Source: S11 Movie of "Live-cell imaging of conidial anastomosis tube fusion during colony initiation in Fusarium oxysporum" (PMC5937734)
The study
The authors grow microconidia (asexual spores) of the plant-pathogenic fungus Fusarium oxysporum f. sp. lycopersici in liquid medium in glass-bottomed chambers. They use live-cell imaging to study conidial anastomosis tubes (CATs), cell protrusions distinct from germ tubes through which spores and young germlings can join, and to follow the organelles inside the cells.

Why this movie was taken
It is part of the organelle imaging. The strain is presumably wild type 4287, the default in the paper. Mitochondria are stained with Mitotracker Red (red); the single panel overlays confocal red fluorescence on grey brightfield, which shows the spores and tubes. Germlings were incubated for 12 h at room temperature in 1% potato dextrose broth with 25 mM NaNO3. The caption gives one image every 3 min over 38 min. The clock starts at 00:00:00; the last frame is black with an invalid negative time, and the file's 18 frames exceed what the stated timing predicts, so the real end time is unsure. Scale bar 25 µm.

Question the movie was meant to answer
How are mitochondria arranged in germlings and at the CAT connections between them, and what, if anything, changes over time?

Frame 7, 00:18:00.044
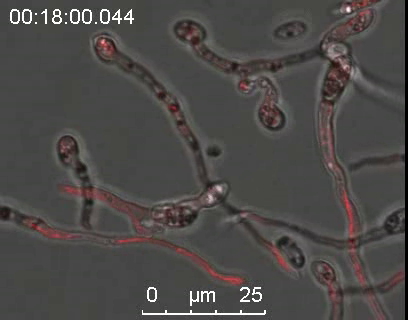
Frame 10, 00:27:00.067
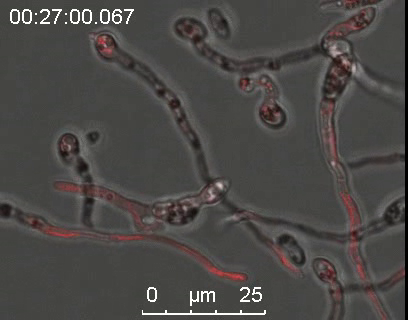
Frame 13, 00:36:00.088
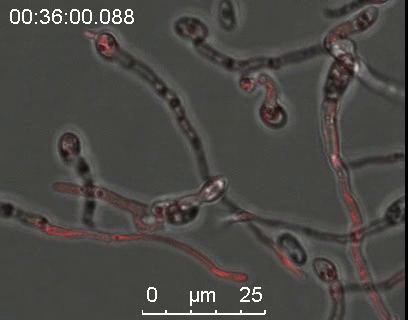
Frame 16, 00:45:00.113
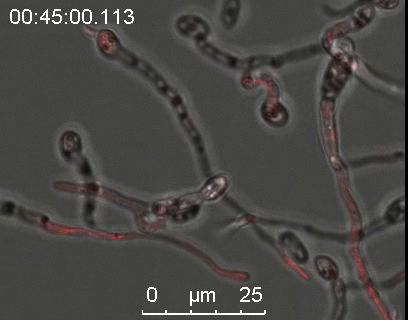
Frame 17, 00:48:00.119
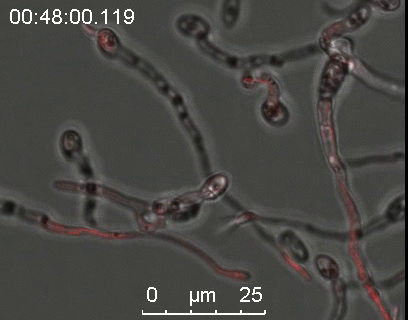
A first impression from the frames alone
Mitochondria enter the curled process late, climb it as dots, and then join the round body as a thread. Seen: the neck is almost unstained while the spore and round body are stained. Stain then rises from the spore to the bend (about 12-27 min), becomes a file by 33 min, and spans the last dim break from 39 min through the last four usable images. Known: CATs fuse and give cytoplasmic continuity. Inference: organelle entry is delayed relative to formation of the process, and the closing of the break may mark fusion, opening of the junction, or mitochondria finally crossing an older opening. If the body is the neighbour's peg, this is a rare view of mitochondria reaching a CAT junction. If it is the process's own tip, it is filling within one cell. Both cells carry the same dye, so origin is unknown.

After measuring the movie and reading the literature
Mitochondria fill a bridge between joining fungal germlings
At one junction in one movie, stained mitochondria appear over about half an hour along a curled tube from a spore and end as a continuous thread reaching a small body beside the neighbouring cell, an event the authors already arrow in their own figure.

Fungal germlings join through small bridges, the conidial anastomosis tubes (CATs). The first reader saw mitochondria enter a curled process late, climb it as dots, and join a small round body as a thread. The decisive tests for fusion (a wall marker, a second colour, a z-stack) are absent from this one-dye movie, so fusion and its timing remain untested.

The visible change is real, at one junction of one. Along the drift-corrected path, sustained red appears at the neck base in frames 4-6, the upper neck in 7-11, the bend in 10-12 and the last break in 12-14. The weakest point along the break is 4-10 until frame 12, then 15, 24, 25.5, 33 and 34. Background patches never exceed 3.3 in the last four frames.

Several measurements go against the full reading. The early colour is stored in coarse blocks, so 'unstained' is only an upper limit. The body-side edge of the break fills before its middle, so closing is two-sided. Focus falls at the target from 4.8 to 3.1. Between frames 9-12 and 14-17 most stained pixels fade, but the target is only one of nine patches that brighten, and another brightens more. Refocusing could therefore exaggerate the joining, although the spread over many frames argues against it as the whole cause. The neighbour's germ tube never gains red (14.6 to 3.4), so passage beyond the body is not seen.

The body hangs on a short stalk below the neighbour's germ tube and is stained early. S9 and Fig 14 show the same layout once, a short peg meeting a curled process, with GFP crossing within a one-minute interval. I infer that the body is the partner's CAT peg, and that mitochondria from spore and peg form one file (about 60%).

Repetition is limited. None of the four other movies opened has a mitochondrial stain. Within S11, both arrowed sites gain red in mid-bridge, but only this one shows a stepwise climb and a closing break. In S10 a nucleus appears across an already visible bridge after 30-40 min, so late organelle passage would not surprise.

The source paper already shows the core event. Fig 17 arrows this junction and goes from separate dots to a thread at 0, 12 and 21 min, fitting frames 10, 14 and 17. Its text says that tubular mitochondria move through fused CATs. Mitochondria in CATs are also reported in Verticillium and Colletotrichum. Only the earlier filling and two-sided closing are left, from one event. I score it low.

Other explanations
1. Focus drift, or bending of the tube, brings an existing mitochondrial thread into the confocal plane (about 20% as the main cause). For: defocus at several places; bright droplets fade as red appears; eight other patches also brighten in the same interval. Against: signal appears over many frames from neck to bend to gap, not at once; most stained pixels lose signal. The right-hand tube is not a clean control: its focus is steady but its red rises from 6.7 to 8.5 and returns to 6.4. Refocusing could well exaggerate the joining at 36-39 min.
2. The body is the tip of the spore's own process, so the thread is filling within one cell (about 15%). For: nothing is seen to pass from the body into the neighbour's germ tube. Against: its separate stalk and early separate stain.
3. Overlying but unjoined cells (about 5%): no z-stack to exclude it.
Bleaching and noise do not explain a local rise; coding does make the early 'empty' phase unreliable.

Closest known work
Nearest: PMC5937734 (source, opened): same cells and same event, Fig 17. Left as new: the earlier frames, the measured order, and the two-sided closing, at one junction.
PMC8139932 (opened, organelle passages): Verticillium dahliae, MitoTracker Red, many instances of mitochondria entering or apparently migrating through CATs, Fig 4b. Same kind of event, other species; no time-course of filling in the passages read.
PMC8015167 (opened, organelle passages): Colletotrichum, mitochondria moving through fused CATs, Fig 6G-I; between species, no time-course of filling in the passages read.
PMC3271119 (seen in search only): labelled nuclei after CAT fusion in C. lindemuthianum.

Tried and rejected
Field-wide brightening: whole-frame red falls. Noise: background patches reach at most 3.3 against 24-34 at the weakest point of the thread. Transfer into the neighbour's germ tube: red falls there. A strictly one-way climb: the body-side edge fills before mid-gap. A repeat of the stepwise climb at the second site: the loop rises gradually and its far limb is stained from the start. Local gain as proof of transport: eight other patches also gain. Delay after fusion: the moment of wall opening is not visible, so none can be measured.

